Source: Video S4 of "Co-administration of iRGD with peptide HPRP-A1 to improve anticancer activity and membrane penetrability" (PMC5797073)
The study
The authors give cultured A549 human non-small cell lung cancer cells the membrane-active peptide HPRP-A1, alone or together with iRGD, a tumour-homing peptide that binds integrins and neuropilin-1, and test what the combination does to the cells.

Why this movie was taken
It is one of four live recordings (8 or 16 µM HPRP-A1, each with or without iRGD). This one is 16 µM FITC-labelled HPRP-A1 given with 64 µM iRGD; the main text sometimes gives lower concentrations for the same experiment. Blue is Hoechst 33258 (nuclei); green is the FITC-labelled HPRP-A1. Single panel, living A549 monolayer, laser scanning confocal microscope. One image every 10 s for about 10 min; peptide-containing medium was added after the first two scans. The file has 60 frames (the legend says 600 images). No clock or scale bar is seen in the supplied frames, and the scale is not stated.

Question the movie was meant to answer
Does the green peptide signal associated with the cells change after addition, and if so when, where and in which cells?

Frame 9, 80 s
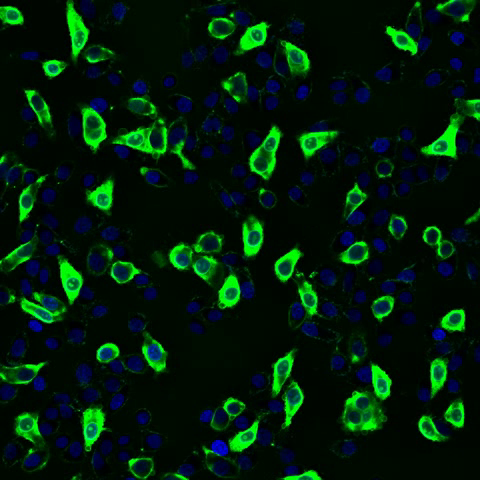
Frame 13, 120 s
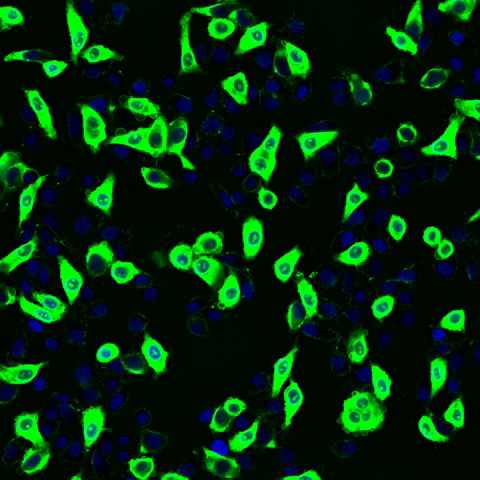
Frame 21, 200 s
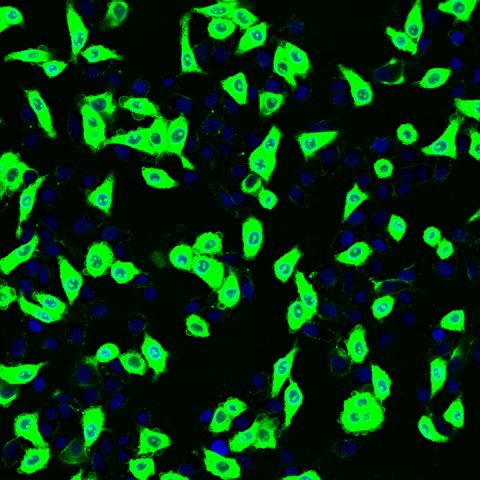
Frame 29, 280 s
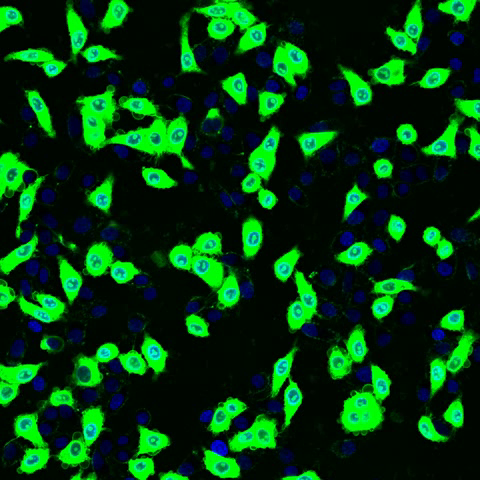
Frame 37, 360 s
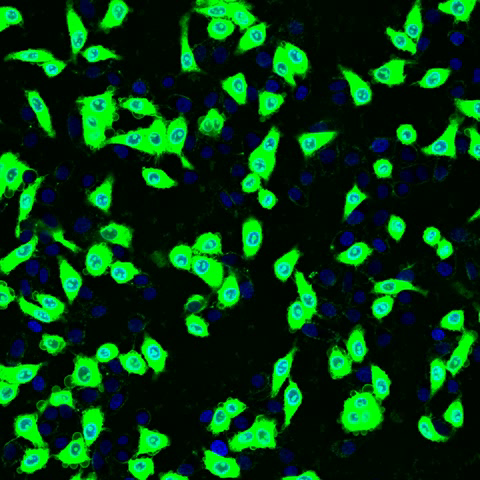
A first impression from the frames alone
A small FITC spot marks the future entry site about two minutes before the membrane gives way there. Seen: by about 110-120 s a bright point sits at the upper edge of this otherwise dark cell. It persists at 150-210 s, enlarges by 230 s and becomes a cap at 250-260 s. The cap stays on that side until about 300 s, then peptide surrounds the nuclear lobes at 320-330 s and both lobes are labelled by 350 s. Inference: a long-lived surface nucleus (peptide cluster, anionic lipid or glycan patch, or a thin protrusion) could set both place and time of failure, so the threshold would be local rather than a whole-cell average. The notes describe local entry, but not a stable spot that predates it at the same site. Against this, many dark cells carry spots that never become entry sites, so spots alone are not sufficient.

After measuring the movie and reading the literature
A peptide spot occasionally marks a later entry site
In one lung cancer cell a tiny fluorescent peptide spot sat at the cell's tip for about two and a half minutes before peptide flooded in from exactly there, but only about 3 of 66 cells scored in four movies showed such a clear long warning, and most lasting spots led to nothing.

First, what is missing or came out against the idea. Prediction a minute ahead is close to chance: 8 of 66 entry sites were in the top tenth of border brightness 60 s before spreading, where about 6.6 are expected. The shuffled-position test for individual spots was not run. Composition and cause cannot be tested in these movies.

In the chosen cell the sequence is real. The apex is dark for seven frames. A point appears at 70 s, keeps its place and brightens nearly threefold while covering only a few pixels. From 220-230 s it widens into a cap, which spreads down round the two nuclear lobes by 320-340 s and labels them by about 350-360 s. The first reader was right except that the spot is older: its lead is about 150 s. The same cell also holds a counterexample. A corner spot, present from the first frame and at least as bright until 110 s, is passively overrun. Brightness alone did not choose the site.

Is this a rule? From 77 late-filling candidates in four movies, 66 could be scored once filled neighbours were masked. Cells that filled over more than about a third of their area at once were excluded, so the sample favours focal entry and gives no rate for it. Each entry site was ranked against other border positions of its own cell. Mean rank was 0.48 before peptide, 0.57 at 60 s before spreading, 0.65 at 40 s, 0.83 at 20 s and 0.91 at 10 s. The target cell, as a positive control, ranked 0.95 throughout that minute. Median lead was 20 s. It reached 80 s in 8 of 66 cells, and about 3 look clean by eye: this one and two in S2. Of 460 lasting spots, 240 never changed, 86 vanished and 76 were overrun.

So entry sites are usually announced tens of seconds ahead, which may simply be leakage starting, and only rarely minutes ahead. I favour focal membrane failure with a variable first stage. A surface cluster, a leaky tip or bleb, and a landed aggregate remain open; one optical plane every 10 s with no second dye cannot separate them. The proposal that a nucleus sets place and time is not supported across cells: place in a few, time in none tested.

The source paper gives whole-field intensity only. Entry from a single dot is published for histatin-5 in Candida, with dye co-entry, and entry from specific areas is acknowledged for mammalian cells. The mammalian primary papers were not opened. What remains is a new case of a known kind, resting on about three cells.

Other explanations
(a) Coincidence, since spots are common. For: of 460 spots lasting 60 s or more in four movies, 240 never changed, 86 vanished, 76 were overrun from elsewhere and 58 were classed as growing; at most 26 of those 58 led to a region of 100 px or more within about 80 s, some only by merging with neighbours (not checked by eye). Against: in this cell brightening and enlargement are continuous and centred on the spot. The deciding test (spot positions shuffled along each border) was not run. About 20%. (b) The spot is already entry: a leaky tip, bleb or thin protrusion. For: steady brightening; another S4 cell shows a small ring that fills within 20-30 s (44,346). One plane at 10 s cannot separate this from a surface cluster; it is a version of the best explanation. (c) A peptide aggregate or debris landed at 70 s. For: it appears within one frame (29 to 74). Against: fixed place and steady growth; a landed aggregate could itself be the trigger. About 15%. (d) It belongs to the dark cell above. For: it lies between two nuclei. Against: peptide spreads only into the lower cell. About 5%. (e) Display or compression artefact: rejected, because it lasts 15 frames or more and is unsaturated.

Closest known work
Nearest: PMC2568956 (opened): FITC-histatin-5 on Candida albicans, confocal every 9 s. Peptide covers the surface, then one punctate site appears on or near the membrane and peptide, with propidium iodide or rhodamine B, spreads from it; one site per cell, not matching bud scars or Spa2. Same: a peptide dot precedes and locates flooding of the cytoplasm. Differs: yeast, another peptide, dye co-entry shown; the passages read report no minutes-long wait and no count of dots that fail. PMC8639150 (opened): says direct translocation of cell-penetrating peptides 'often seemed to originate from specific areas of the cells', citing Duchardt 2007, Hirose 2012, Allolio 2018 and others; those primary papers were not found in the search and not opened, so the wait may already be described there. PMC7794472 (no match for the terms) and PMC9409441 (reference-list hit only) were opened by search terms and added nothing. Left as new: at most the minutes-long wait at a fixed dot, in about 3 cells.

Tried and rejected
1) First ranking, with onset at 24 px above level 90, gave strong 40-60 s prediction in S1 and S2; rejected as inflated because spreading had already begun. Redone at 15 px above 50. 2) First lead measure was contaminated by filled neighbours; redone with neighbours masked. 3) Of the 8 automated leads of 80 s or more, 5 are not counted as clean: S4 35,226 and 61,241 lie in crowded junctions; S2 191,360 is a pre-existing bright edge whose cell did not fill until frames 47-52; S2 116,319 and 263,309 look diffuse. 4) The 'growing' class in a check contains spots that stay tiny and is not used as a rate. 5) Seed watershed split cells and was dropped. 6) Lags, thresholds and movies were tested together without correction for multiple tests.

